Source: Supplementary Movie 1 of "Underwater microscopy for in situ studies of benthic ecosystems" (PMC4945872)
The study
The authors built a diver-deployed underwater microscope with a long working distance objective, an electrically tunable lens for fast focusing and a ring of focused LEDs, and used it to film living corals and other seafloor organisms with little disturbance, in the sea and in lab tanks.

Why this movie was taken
It is a lab feeding test. Artemia nauplii (small live prey) were injected into the tank near a living colony of the coral Stylophora, and neighbouring polyps were filmed. There is one panel and no stain or genetic marker is mentioned; the paper says most imaging used white LED reflected light, so colours should be those of the specimen, though the lighting is not stated for this movie. Depth of field is shallow, so polyps in front or behind are blurred. 3x objective, field about 2.65 x 2.22 mm, captured at 5 frames per second, played at 48x live speed. The printed clock (upper right) runs from 0 to 10 min. Scale bar 1 mm.

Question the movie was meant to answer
What do the coral polyps do, individually and relative to their neighbours, after prey is added?

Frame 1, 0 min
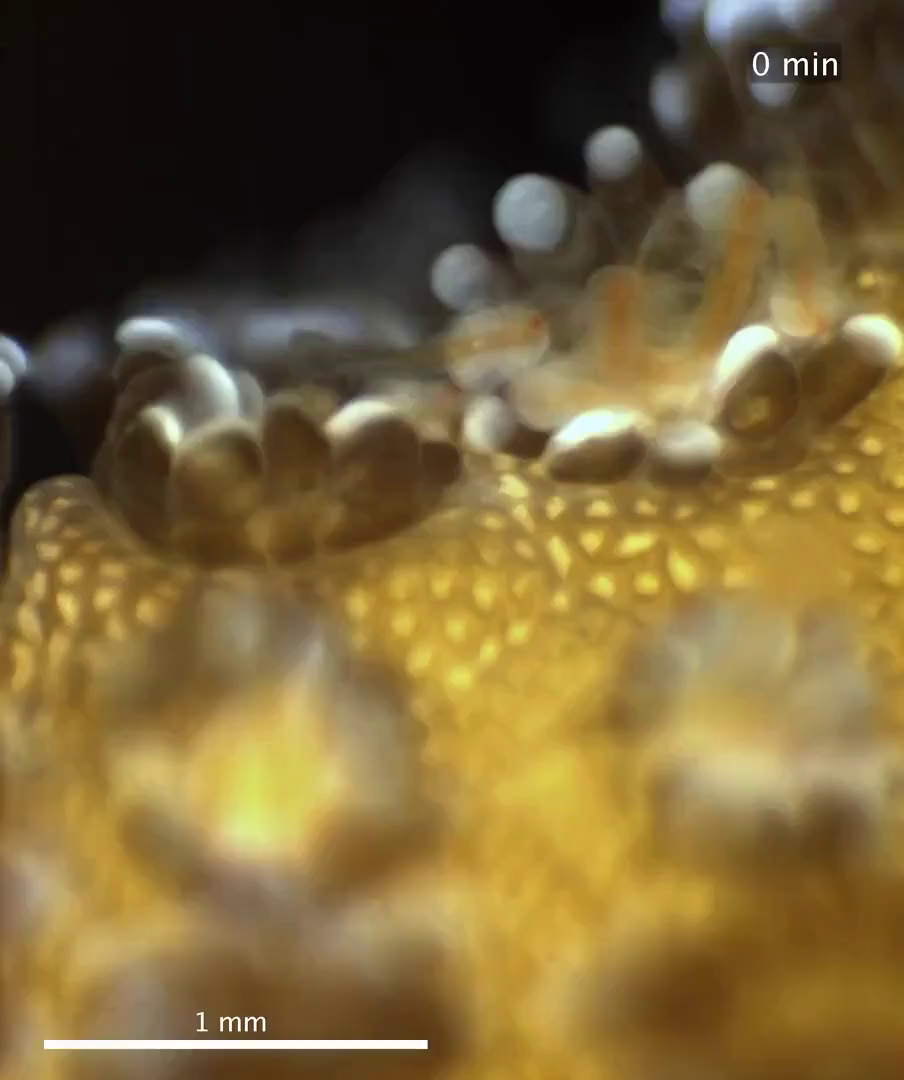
This is a *Stylophora* colony, a sheet of genetically identical polyps joined by living tissue, the coenosarc, over a shared skeleton. Each polyp is a mouth ringed by short tentacles whose pale, knob-like tips are, in corals generally, packed with stinging and adhesive cnidae. The golden-brown tissue probably owes its color to symbiotic algae, which supply sugars; the bright flecks between polyps are probably skeletal spinules showing through. Captured animals add nitrogen and phosphorus. In related corals, prey chemicals and touch trigger cnidae discharge, then muscles and cilia bring food to the mouth, and gastrovascular canals can share the products of digestion. The test asks whether polyps handle prey separately or also respond to their neighbors.

Feeding appears to be under way already. One polyp at the branch edge holds its tentacles apart, and among them lie several translucent bodies with orange cores, about 0.3–0.5 mm long. One carries a clear red spot like a naupliar eye and lies at the gap between two polyps, its thin hind end trailing toward the neighbor; another, on the far side of the crown, shows a fainter red spot at its inner end. These are most likely *Artemia*, probably held by the tentacles, although a still cannot distinguish held prey from swimming or partly swallowed prey. The neighbor keeps its stubby tentacles bunched around its cup with no clear catch. Whether that polyp is resting, disturbed or has closed over food cannot yet be told.

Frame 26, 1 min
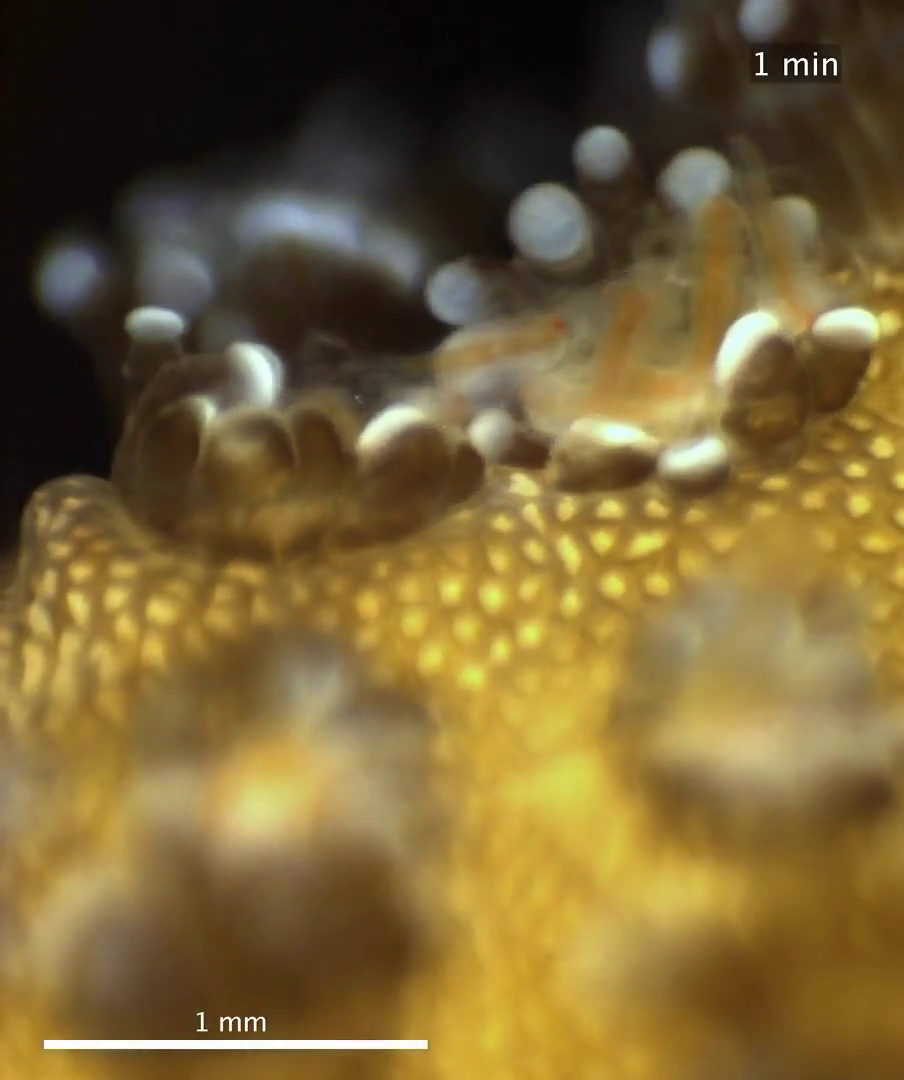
The feeding polyp keeps hold of its catch for the whole minute. Free *Artemia* nauplii would swim out of this view within seconds, but the orange-cored bodies stay among the same tentacles with only slight tilting, and the one with the red eye spot barely moves. This strengthens the case for capture, probably by discharged cnidae and mucus. None has clearly been swallowed, so transfer to the mouth is slow at this stage.

Meanwhile, a blurred polyp behind the branch edge gradually expands, raising its pale tentacle tips by roughly 0.25 mm. Coral polyps generally extend by filling the gastrovascular cavity with water as their retractor muscles relax. Prey scent could prompt this, but so could recovery from the injection. The in-focus neighbor only stretches one tentacle a little and stays bunched, so nearby polyps are not yet moving in unison.

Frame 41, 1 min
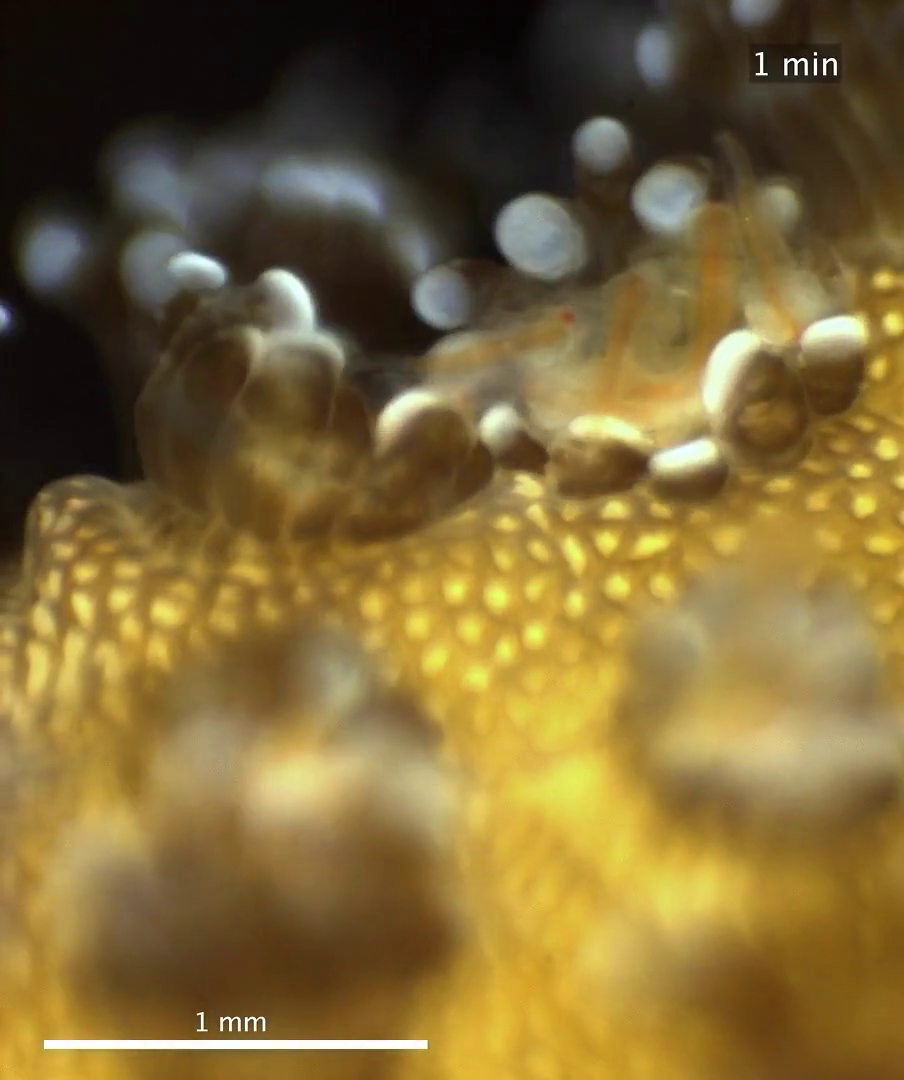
The neighbor that had stayed bunched now begins to extend. It lifts its crown by about 0.2 mm, slowly at first and then faster, and its nearest tentacles straighten and lean toward the prey-laden polyp. Its tissue looks thinner and more translucent as it rises, as expected if the gastrovascular cavity is filling with fluid while the retractor muscles relax. It shows no catch of its own, so prey scent carried by the water may drive the response, but the eye-bearing *Artemia* lies at the gap with its hind end trailing toward this polyp, so light touch is also possible. A nerve-net signal or fluid through the shared canals could contribute, as could simple recovery from disturbance. The lean alone does not show that it is aiming at the food.

A blurred polyp on the nearer face also seems to swell, so expansion is spreading but staggered rather than synchronous. The feeding polyp shifts some tentacle tips by less than 0.1 mm yet still holds the orange-cored bodies, including the one with the eye spot, with no clear swallowing.

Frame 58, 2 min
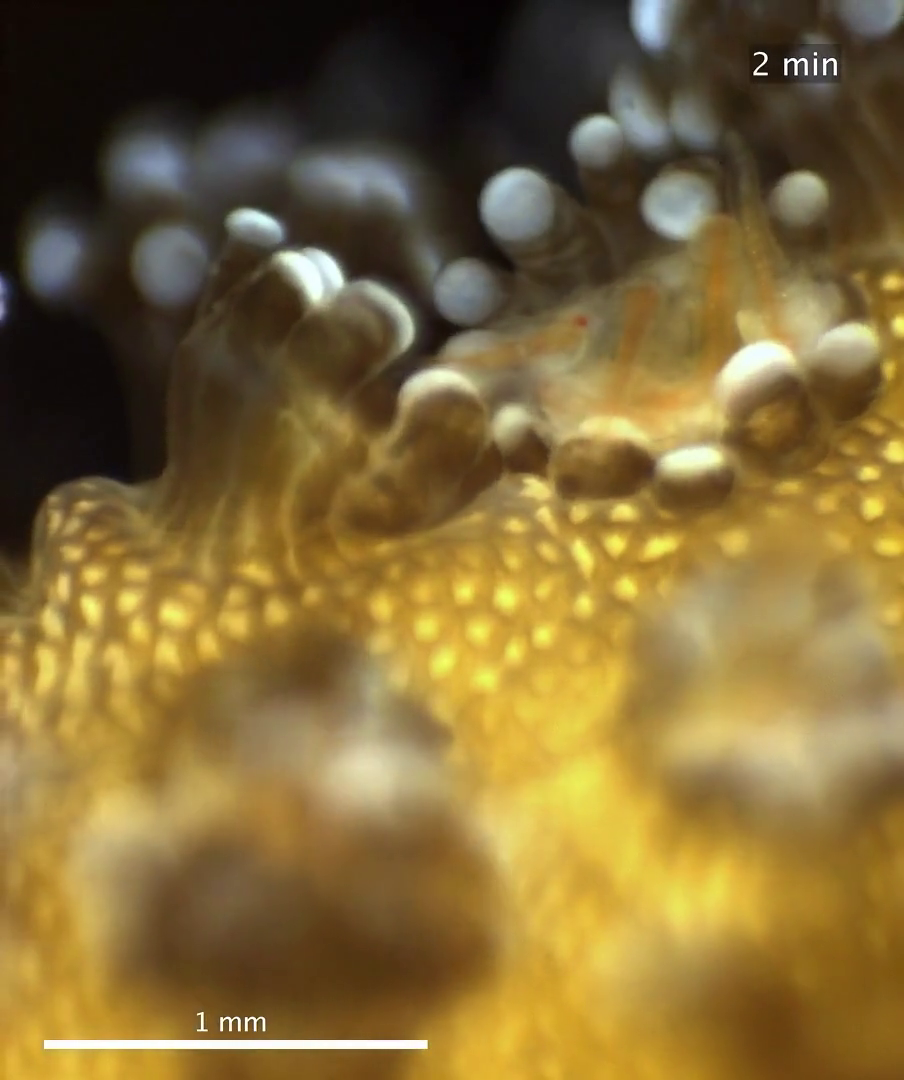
The neighboring polyp now bends as a whole toward the prey-laden polyp as it keeps extending. Its crown moves about 0.15 mm sideways and 0.1 mm higher, mostly in the first part of the interval, then slows. The outer side of its column follows the crown inward, so this is more than even inflation. Probably the column's longitudinal muscles relax more on the far side than on the near side, while fluid in the gut cavity keeps it stiff. Faint lengthwise lines in the stretched wall are probably mesenteries, which carry these muscles. The lean now looks more directed, perhaps following a scent gradient from the catch, but water flow or crowding could also tilt it, and its tentacles do not clearly touch the prey.

Other tentacle tips rise behind the feeding polyp, and the blurred nearer polyp still shifts and swells, so activity spreads unevenly. The *Artemia* stay held with little movement and no clear swallowing.

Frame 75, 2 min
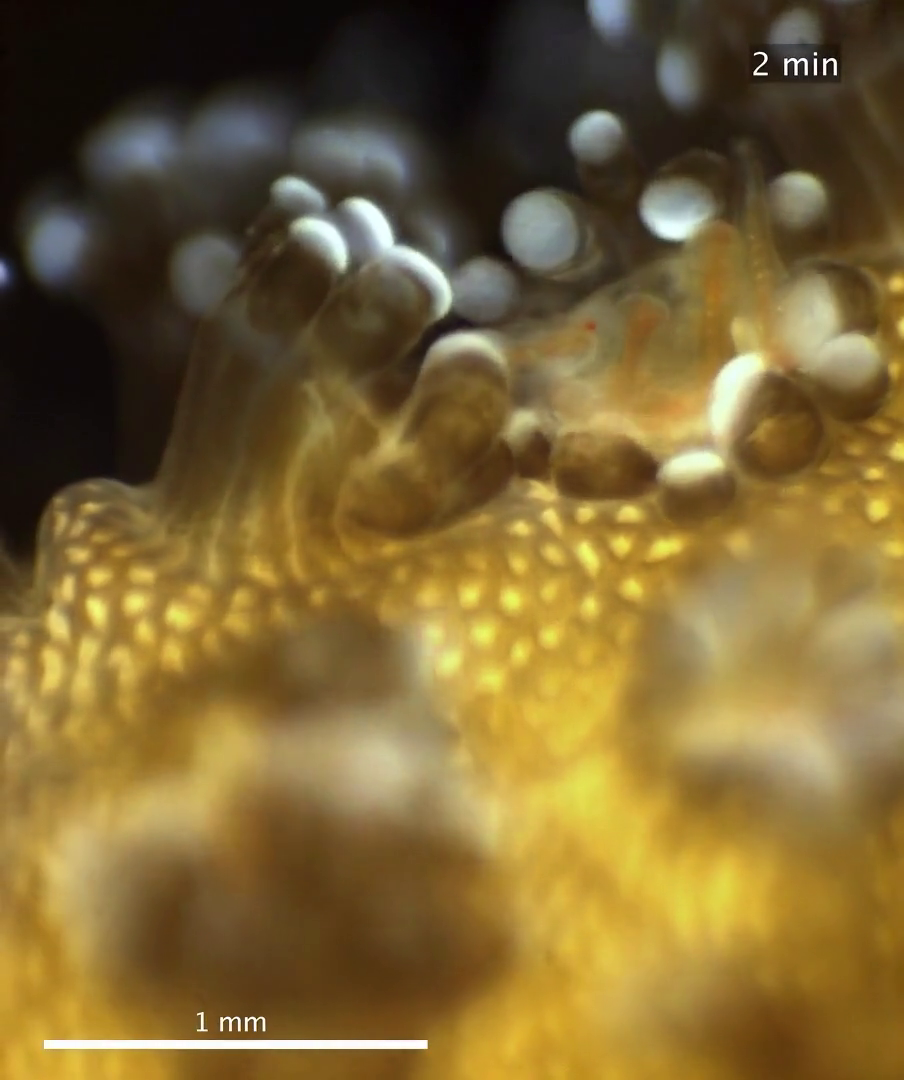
The bunched neighbor is still reaching over the feeding polyp. Its crown shifts about another 0.1 mm sideways and a similar distance upward at a fairly steady pace, while its nearest tentacle lengthens by roughly 0.1 mm. A water current could have swung the column, but that tentacle lengthens from a nearly fixed base, so it is probably being actively extended as its longitudinal muscles relax under internal fluid pressure. Its tip now overlaps the edge of the prey area, though contact is not certain.

The feeding polyp now makes small inward movements. A tentacle behind the prey gradually leans in by nearly 0.1 mm, and late in the interval one on the far side turns its pale, probably cnida-rich tip toward the catch, as if securing it. The *Artemia* bend slightly but stay in place. They appear to lie behind a translucent sheet, either mucus or thin polyp tissue, so the earlier reading that the tentacles alone hold them is too firm; they may already be partly enclosed.

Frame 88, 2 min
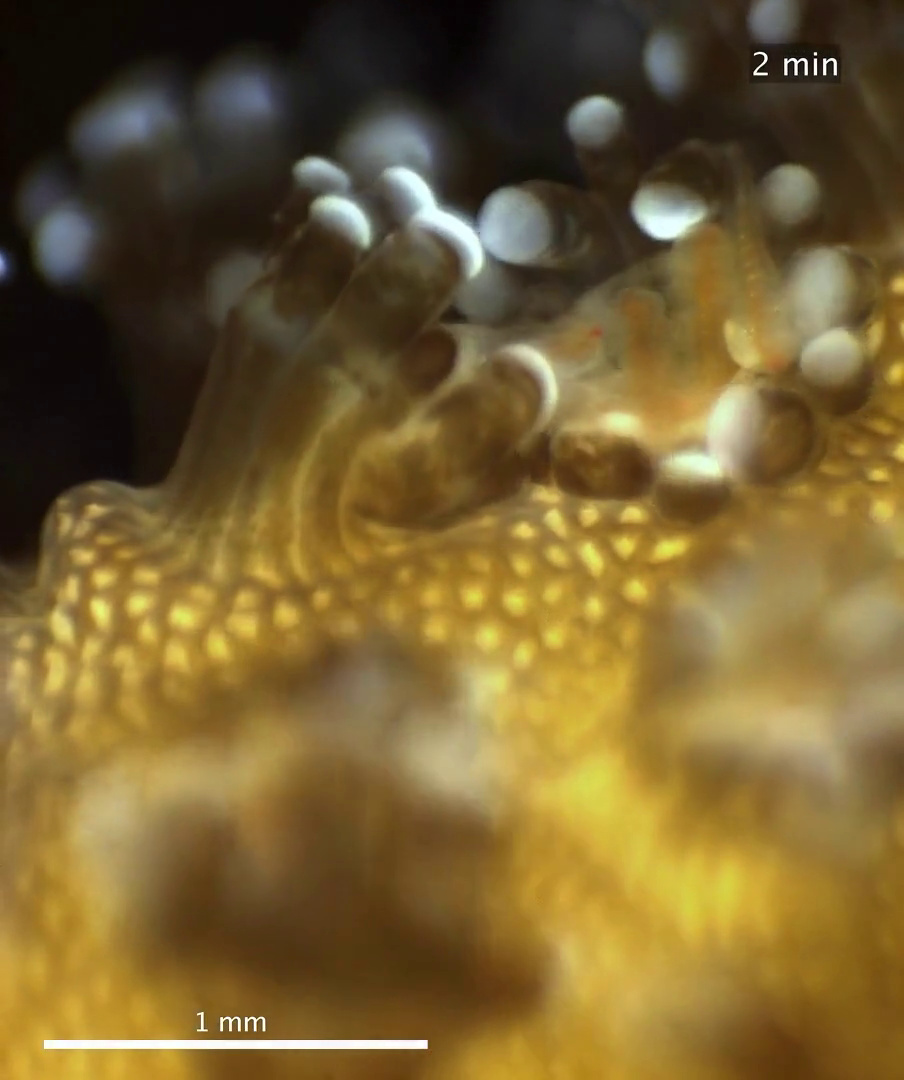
The neighbor now directs one tentacle at the feeding polyp. Its nearest tentacle, upright at the start, swings about 0.2 mm toward the prey, beginning with a quick turn of its tip partway through the interval and continuing gradually, with little change in length. Such bending probably comes from longitudinal muscle shortening on the prey-facing side while fluid keeps the tentacle stiff. A current would be expected to swing nearby tentacles together, but the others mainly ride along as the crown advances steadily by another 0.1 mm or so sideways and upward. This strengthens the case for an active response to food, though scent, touch and nerve signals remain possible triggers.

The pale tip now overlaps the feeding polyp's rim, covering one of its small tentacles, but prey contact is uncertain. A rear tentacle of the feeding polyp drifts about 0.06 mm toward the neighbor's crown. Neither polyp visibly recoils, fitting tolerance between clonemates. The *Artemia* stay behind the translucent sheet, but the red eye spot nearest the neighbor has crept about 0.1 mm toward the middle of the feeding polyp's crown since the start. That probably reflects slow inward transport, or tilting of the animal; swallowing is still not visible.

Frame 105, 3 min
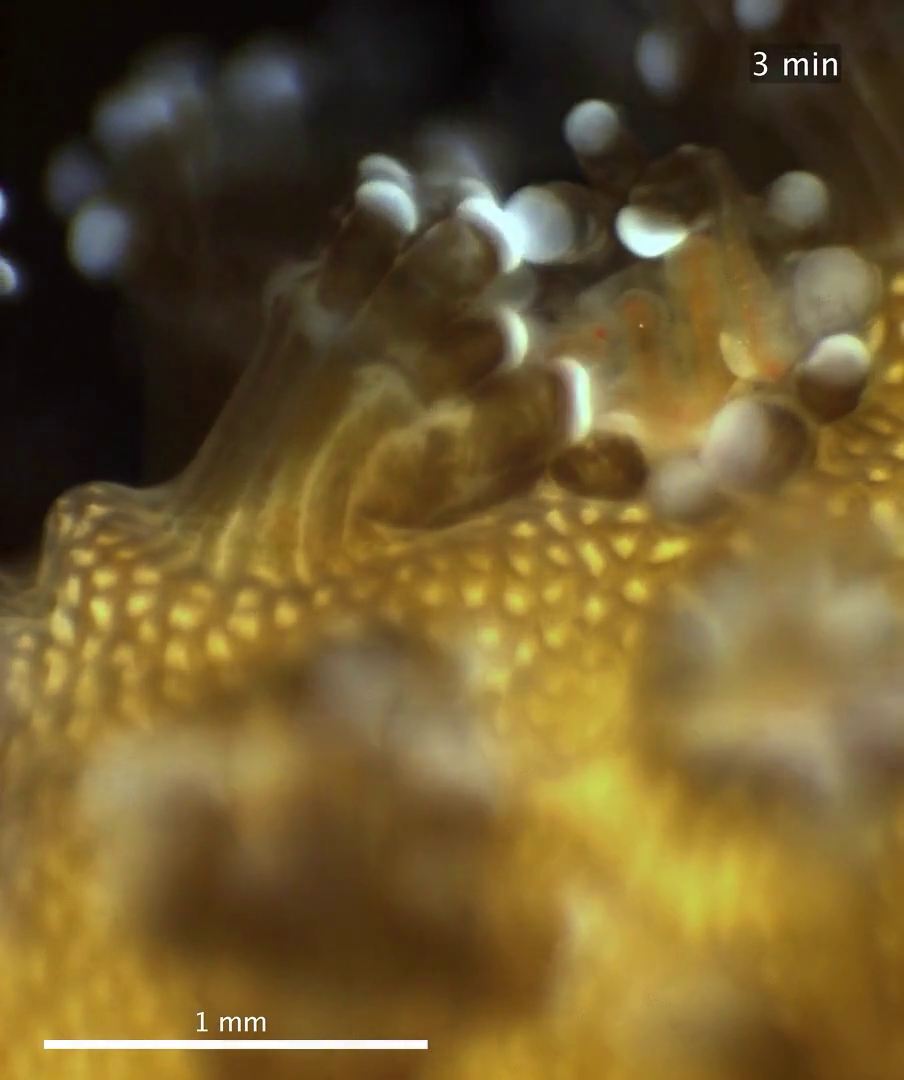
The neighbor is now reaching into the feeding polyp's crown with more than one tentacle. Its crown leans in about another 0.12 mm at a steady pace but rises only slightly, so bending now outweighs inflation. A second tentacle, mostly hidden before, swings out roughly 0.15–0.2 mm toward the catch. The first advances about 0.1 mm, and its pale tip flattens late in the interval at the edge of the translucent sheet. That could be pressing contact, perhaps bringing cnidae against prey or mucus, although a turned tip would look similar.

The neighbor's upper tentacle meets or overlaps the feeding polyp's rear one early. The rear tentacle later moves the same way by about 0.07 mm, probably pushed, with no obvious recoil. A polyp behind leans similarly, so flow may contribute, but other feeding-polyp tips barely shift. That polyp also turns a front tentacle's tip out of focus. The *Artemia* remain in place, with no visible transfer or swallowing.

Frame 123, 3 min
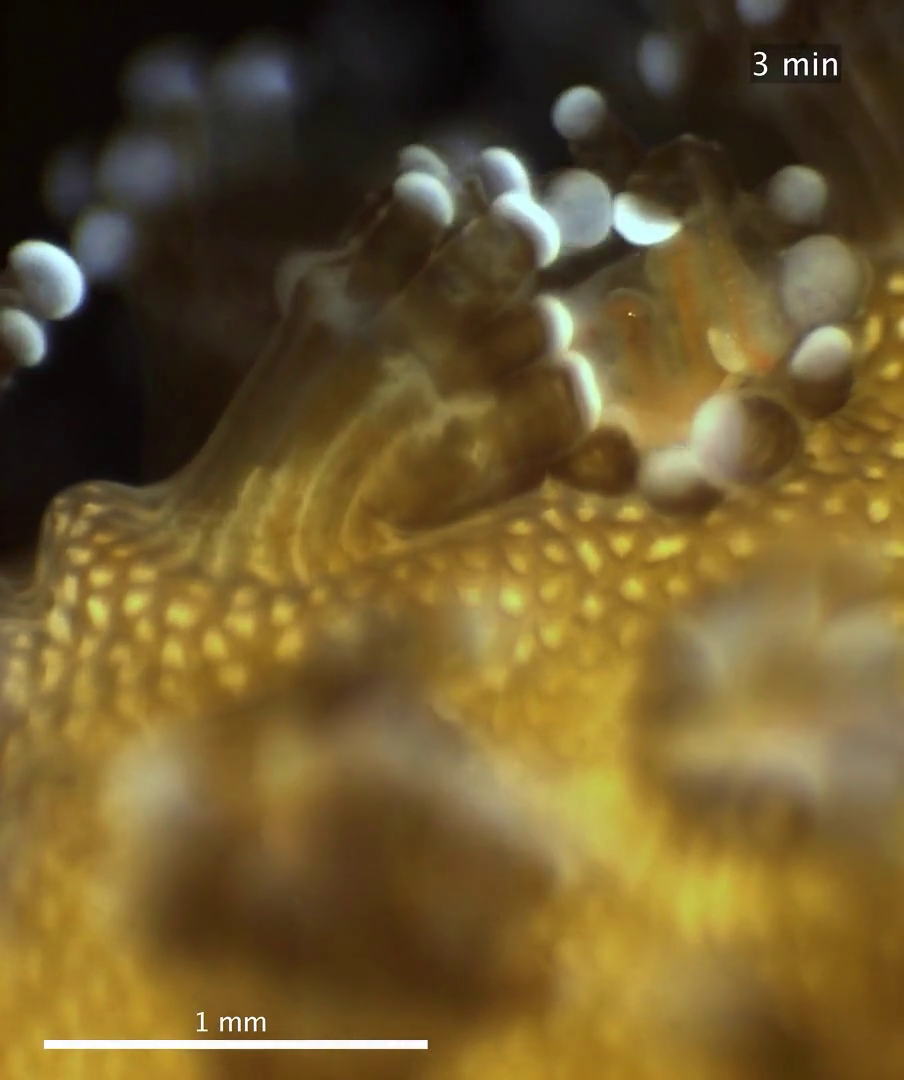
The neighbor keeps folding over the feeding polyp's catch, and its leading tentacle now seems to meet resistance. Its upper crown advances steadily by about 0.1 mm and a middle tentacle by about 0.12 mm, but the first tentacle's tip moves only about 0.03 mm and tilts at the edge of the translucent sheet. This strengthens the case for contact, although active shortening could also stall it. By the end the middle tentacle lies beside it, covering the *Artemia* with the red eye spot; nothing shows that prey has been taken.

The feeding polyp's rear tentacle travels about 0.1 mm alongside the advancing crown, closing the gap to its next tentacle, while that one barely shifts. Pushing therefore fits better than a current, still without clear recoil. The orange-cored prey remaining in view stay in place, with no evident swallowing.

Farther along the branch, another polyp brings two tentacle tips into view, moving toward these two. That could be expansion or bending, perhaps prompted by food.

